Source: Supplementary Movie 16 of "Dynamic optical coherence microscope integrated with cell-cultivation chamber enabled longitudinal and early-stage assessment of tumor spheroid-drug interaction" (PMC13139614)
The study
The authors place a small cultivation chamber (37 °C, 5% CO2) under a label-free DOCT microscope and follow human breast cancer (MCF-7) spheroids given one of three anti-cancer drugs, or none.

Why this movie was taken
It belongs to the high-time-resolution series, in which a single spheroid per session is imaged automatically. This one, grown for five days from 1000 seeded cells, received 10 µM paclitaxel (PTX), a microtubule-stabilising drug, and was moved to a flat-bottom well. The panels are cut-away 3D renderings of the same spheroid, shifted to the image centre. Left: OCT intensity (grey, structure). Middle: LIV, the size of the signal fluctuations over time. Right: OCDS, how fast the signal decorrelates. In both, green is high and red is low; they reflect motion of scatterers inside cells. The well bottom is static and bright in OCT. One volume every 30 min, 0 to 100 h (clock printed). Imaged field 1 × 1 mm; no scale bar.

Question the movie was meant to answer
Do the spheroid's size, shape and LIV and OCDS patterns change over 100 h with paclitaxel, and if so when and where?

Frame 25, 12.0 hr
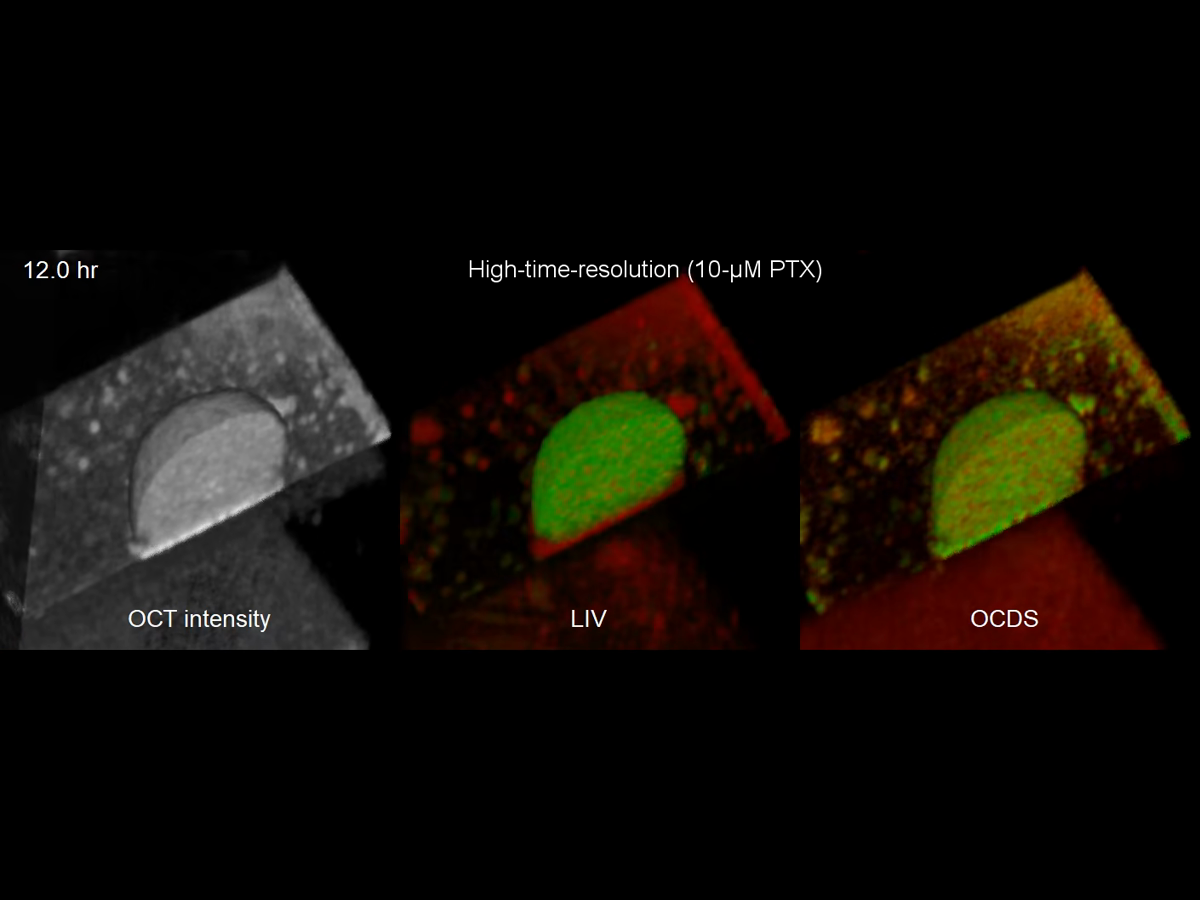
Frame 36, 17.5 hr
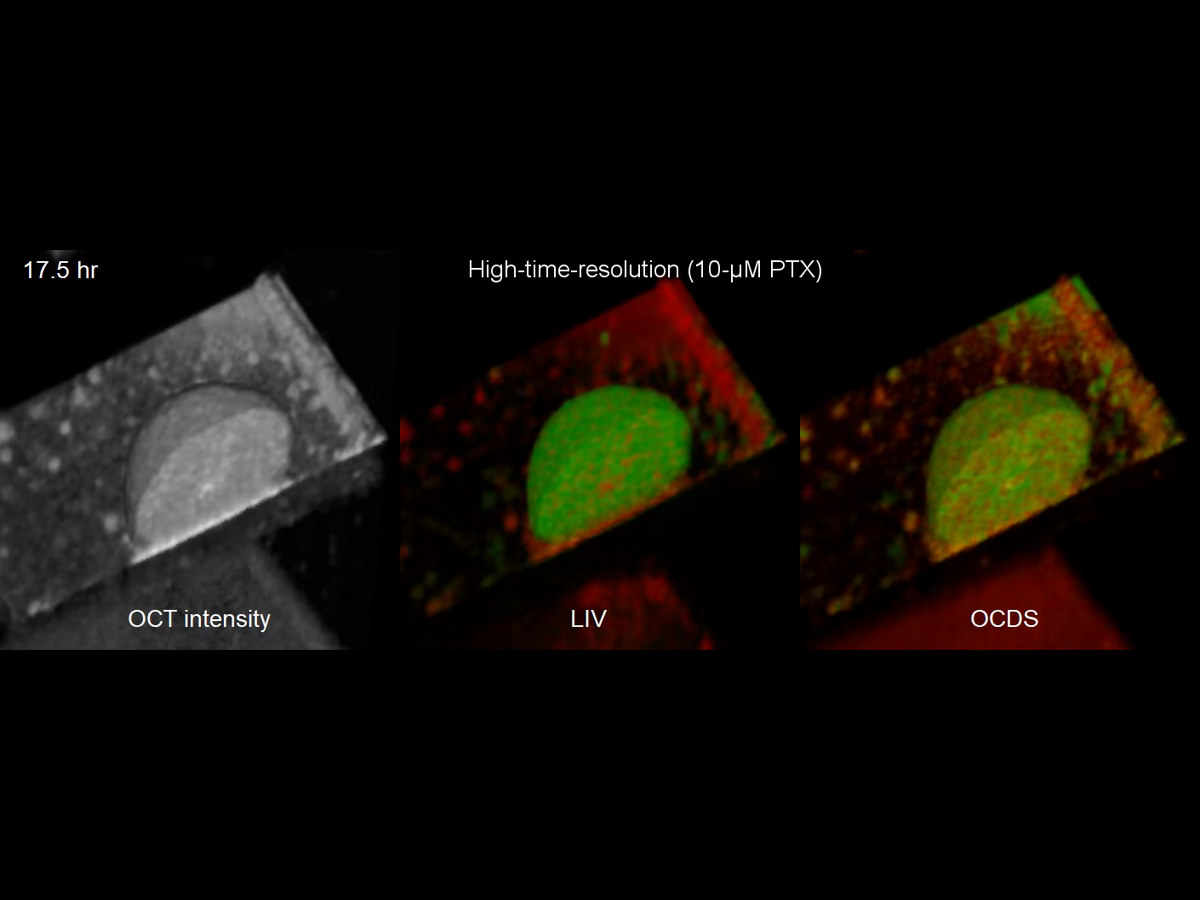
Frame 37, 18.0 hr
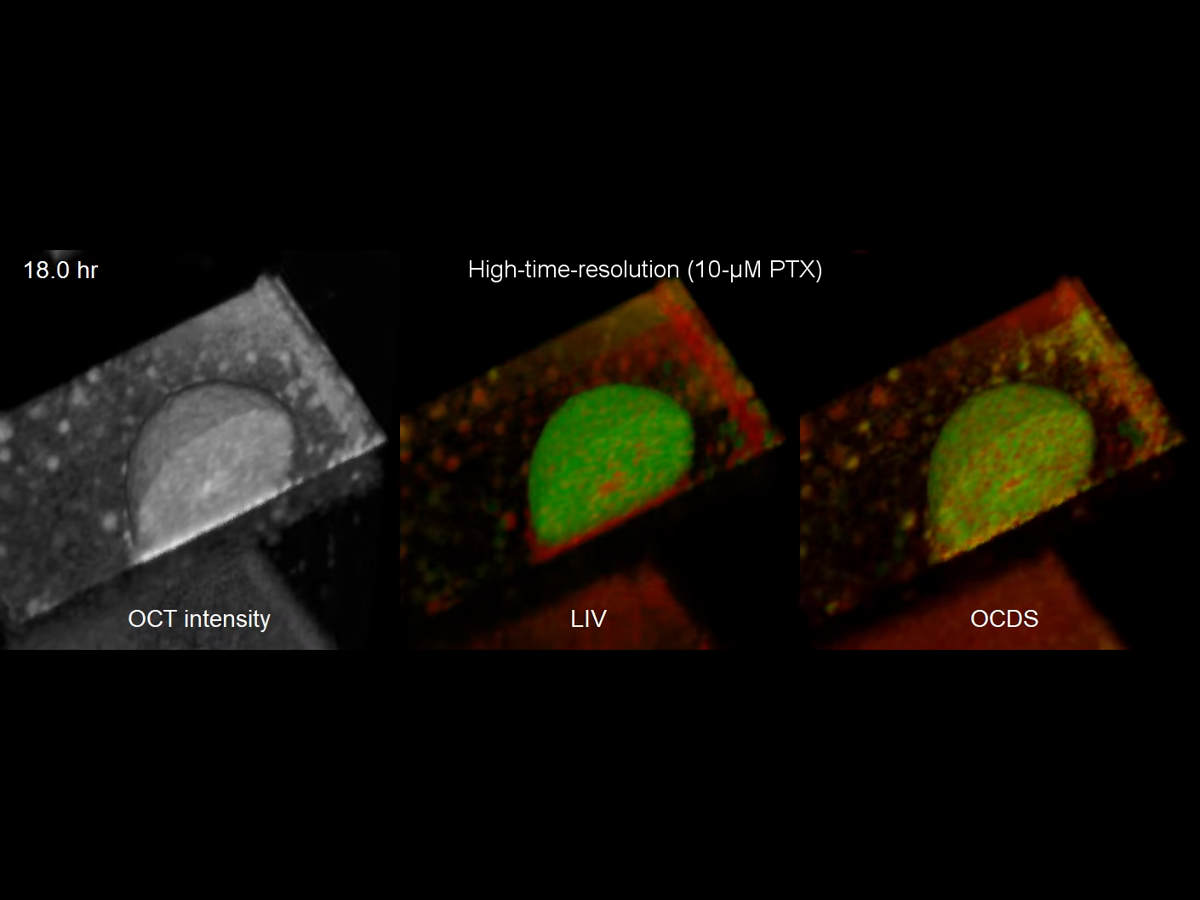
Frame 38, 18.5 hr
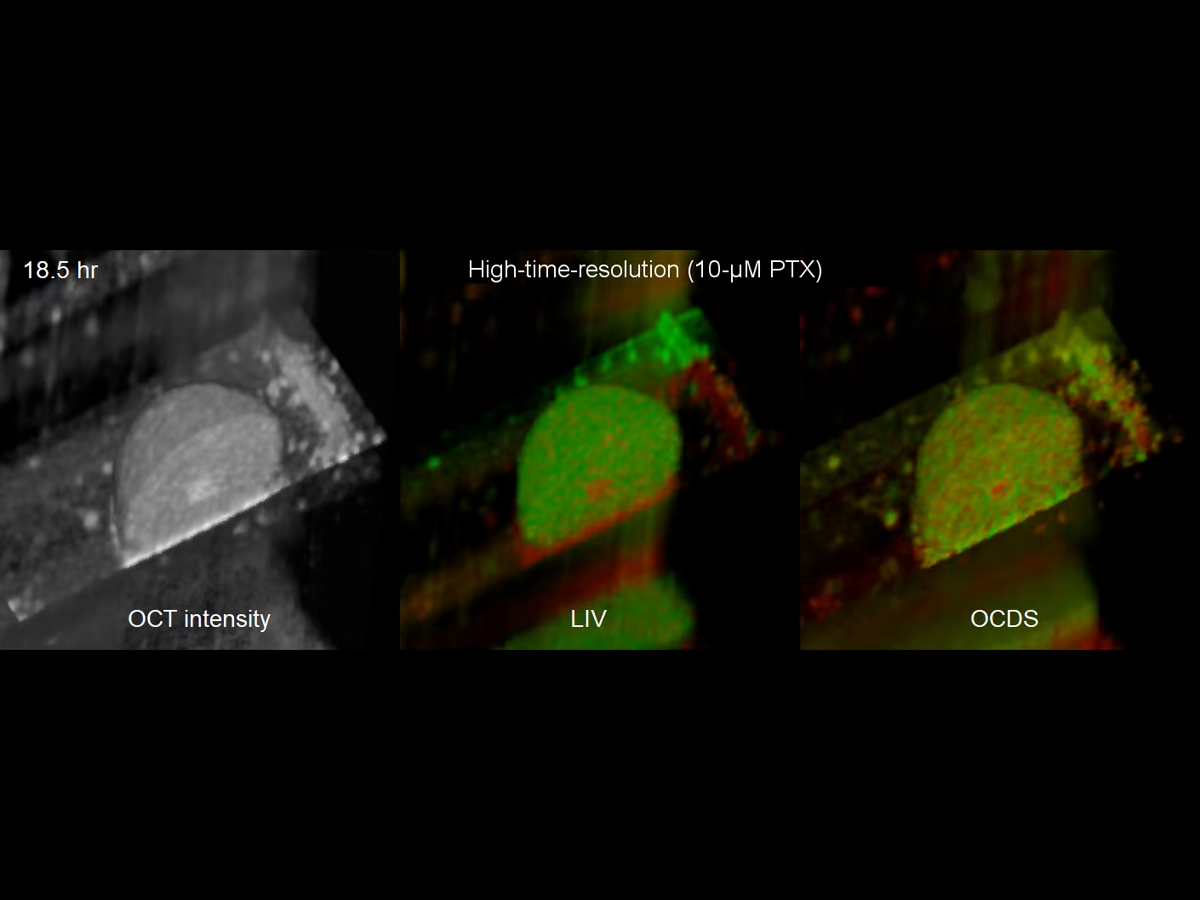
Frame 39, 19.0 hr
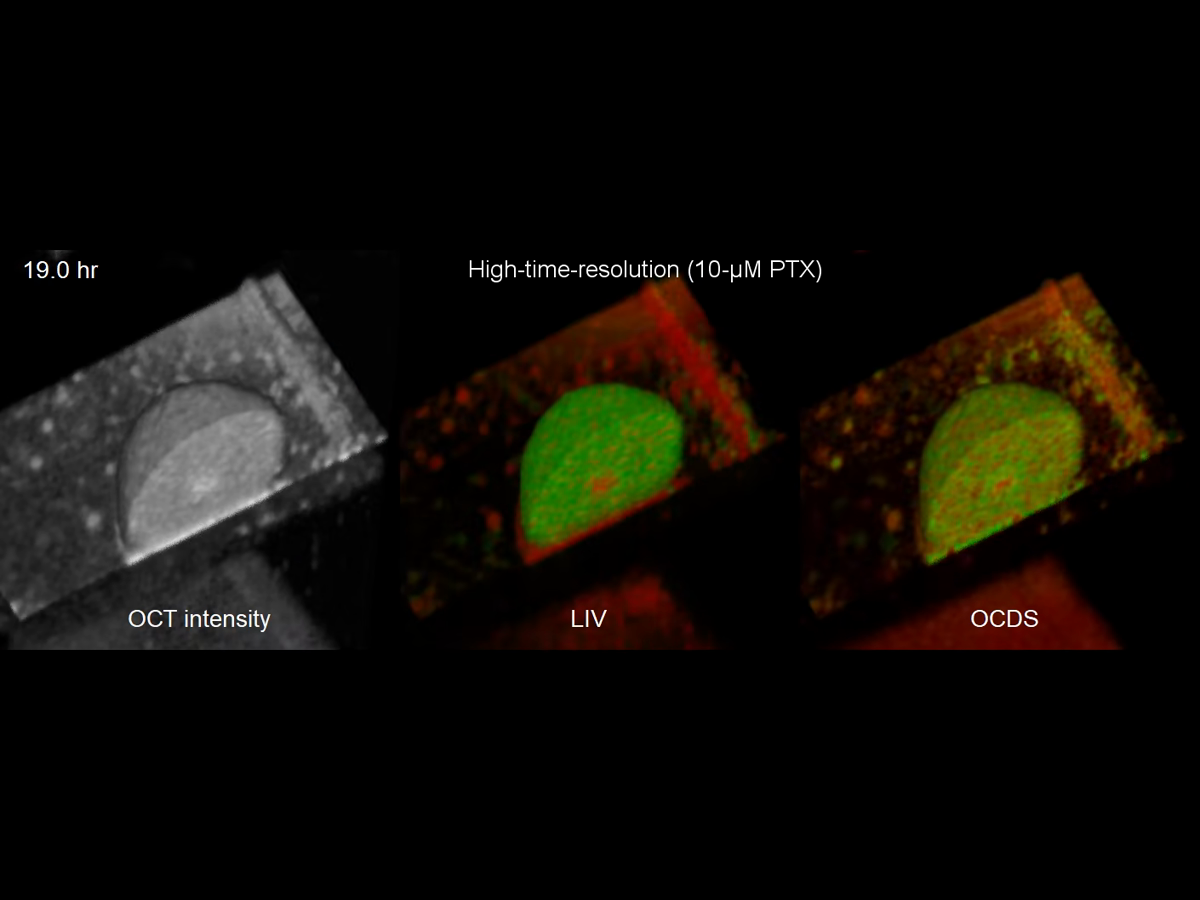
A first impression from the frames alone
Inside-out reversal of the slowing pattern: outer tissue slows first, then deep tissue overtakes it at about 46 to 49 h. Frames: low-OCDS mottling appears first in tissue far from the core (about 8 to 12 h), while cells bordering the core stay faster to about 45 h. That border then falls, and from about 50 h the low-OCDS zone is central with a faster margin. The static base swings both ways during this time, so a uniform signal shift does not explain it. Established: oxygen and nutrient limitation alone should slow the centre first, and paclitaxel penetrates layered tumour cells slowly. Inference: two processes may overlap, an outside-in drug effect followed by a deep effect from late drug arrival, hypoxia or both. The background does not predict a reversal.

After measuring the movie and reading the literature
Paclitaxel slows outer spheroid cells before deep ones
In all three paclitaxel-treated tumour balls measured, motion inside cells first dropped most in the outer part while cells around the centre stayed livelier. The centre later became the slowest part in one of them clearly, and this late change also happens without the drug.

What cannot be tested comes first. No drug, hypoxia or cell-cycle marker was imaged, and each movie shows one spheroid, so any mechanism here is inference. The late reversal is clear in one paclitaxel spheroid; in the two others it is not established at equal optical depth.

Spheroids normally run down from the inside, as oxygen and nutrients fail. The reader saw the opposite order under paclitaxel: outer tissue slowed first, then deep tissue overtook it.

The pattern is there. I traced the cut face through 201 frames and measured OCDS colour in shells from core to edge. From 2 to 37 h the outer shell fell from 0.546 to 0.463, and tissue bordering the core from 0.574 to 0.518. The difference widened from +0.025 to +0.049, changed sign at 50.5-52 h and reached -0.084 by 75-82 h. It held at equal depth and in 40 of 40 jitters of the traced outline.

Three details change the story. A small gradient exists at the start. The slowest early layer is a middle-to-outer shell, with a faster rim by 34-46 h. And outer tissue partly recovers as the deep tissue falls. LIV does not show the reversal.

The other movies separate the specific from the ordinary. The early outer deficit occurs in 3 of 3 paclitaxel spheroids: in the two others, 9 of 9 time points from 12 to 44 h, also at equal depth. An early outer fall is absent in 3 of 3 spheroids without paclitaxel, one untreated and two on other drugs. Those same three also end with a slower centre. So the early outer fall goes with paclitaxel, while the reversal is largely that fall meeting ordinary core expansion. Clear outer recovery was seen in 1 of 3.

Why the outer part? Slow drug entry is possible: in the two other paclitaxel spheroids the outermost bands are lowest by 12-16 h. In the main movie the rim falls least and no front appears, so I lean to arrest of a cycling outer zone, with quiescent deep cells spared at first.

The paper shows these images but describes a mixture of spots and plots whole-spheroid means. Its OCDS mean at 10 µM, flat from 44 to 80 h, may average opposite regional changes (inference). The group's earlier paper reports low, high and low concentric domains at 1 µM. The layering is known; what remains new is its order in time. Volumetric profiles of the replicates would settle it.

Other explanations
Slow inward penetration of paclitaxel, then late drug arrival in deep tissue (about 30%). For: in the two other paclitaxel movies the outermost bands are lowest by 12-16 h and the centre stays faster. Against: the rim falls least and no front is seen in the main movie; late central slowing also occurs in control. Needs labelled drug; cannot be tested here.

Ordinary core expansion alone (about 10%). For: a slower centre appears in control (about 24 h), doxorubicin (about 30 h) and tamoxifen (about 43 h). Against: it does not explain the early outer fall, absent in those 3 of 3.

Optical depth, signal strength or rendering (about 10%). For: rendered colours, one cut plane, hand tracing; the late reversal in the other paclitaxel movies nearly vanishes at equal depth. Against: the early deficit holds at equal depth in 3 of 3 paclitaxel movies and under tracing jitter; the equatorial slice at 1 µM shows it by eye.

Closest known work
PMC10505213 (opened in passages): same group, MCF-7 with paclitaxel for 1, 3 and 6 days. At 1 µM it reports three concentric OCDS domains (low, high, low), with dead cells at the periphery and centre and live cells between. Same: a faster layer between a slow centre and a slow outside. Left as new: the order in time within one spheroid, i.e. outer deficit from about 8-12 h, crossover near 51 h and partial outer recovery; that paper used three time points.
PMC10858208 (opened in passages): same cells and drugs at 1, 3 and 6 days; low-LIV and low-OCDS regions grow under paclitaxel. No radial reversal in the passages read.
PMC3598667 and PMC5038935 (abstracts only): cell-cycle zones in spheroids; the second shows G0/G1 cells in the centre and S/G2 at the surface. General support for the cycling-zone idea only.

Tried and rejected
Optical depth as the cause of the early deficit: rejected (equal depth). Signal strength: no pattern step at the OCT step. Tracing error: the main sequence survived 40 of 40 jitters; the 12-44 h deficit stayed positive in 20 jitters of each other paclitaxel movie, though as low as +0.006 at 10 µM. Inward front: not found in the main movie. Reversal specific to paclitaxel: rejected, since 3 of 3 other movies also switch. Tamoxifen too has a faster peri-core early, because its centre rises, not because its outer part falls.
Against my reading: 10 µM Study-1 shows no deficit at 0-8 h (-0.005) and almost none at 32 h; late reversal at equal depth is not established there; LIV does not follow.
Cannot be run: volumetric profiles, replicates of this session, drug, hypoxia or cell-cycle markers. Tamoxifen and doxorubicin were profiled only to frames 140 and 115. En face figures were judged by eye.

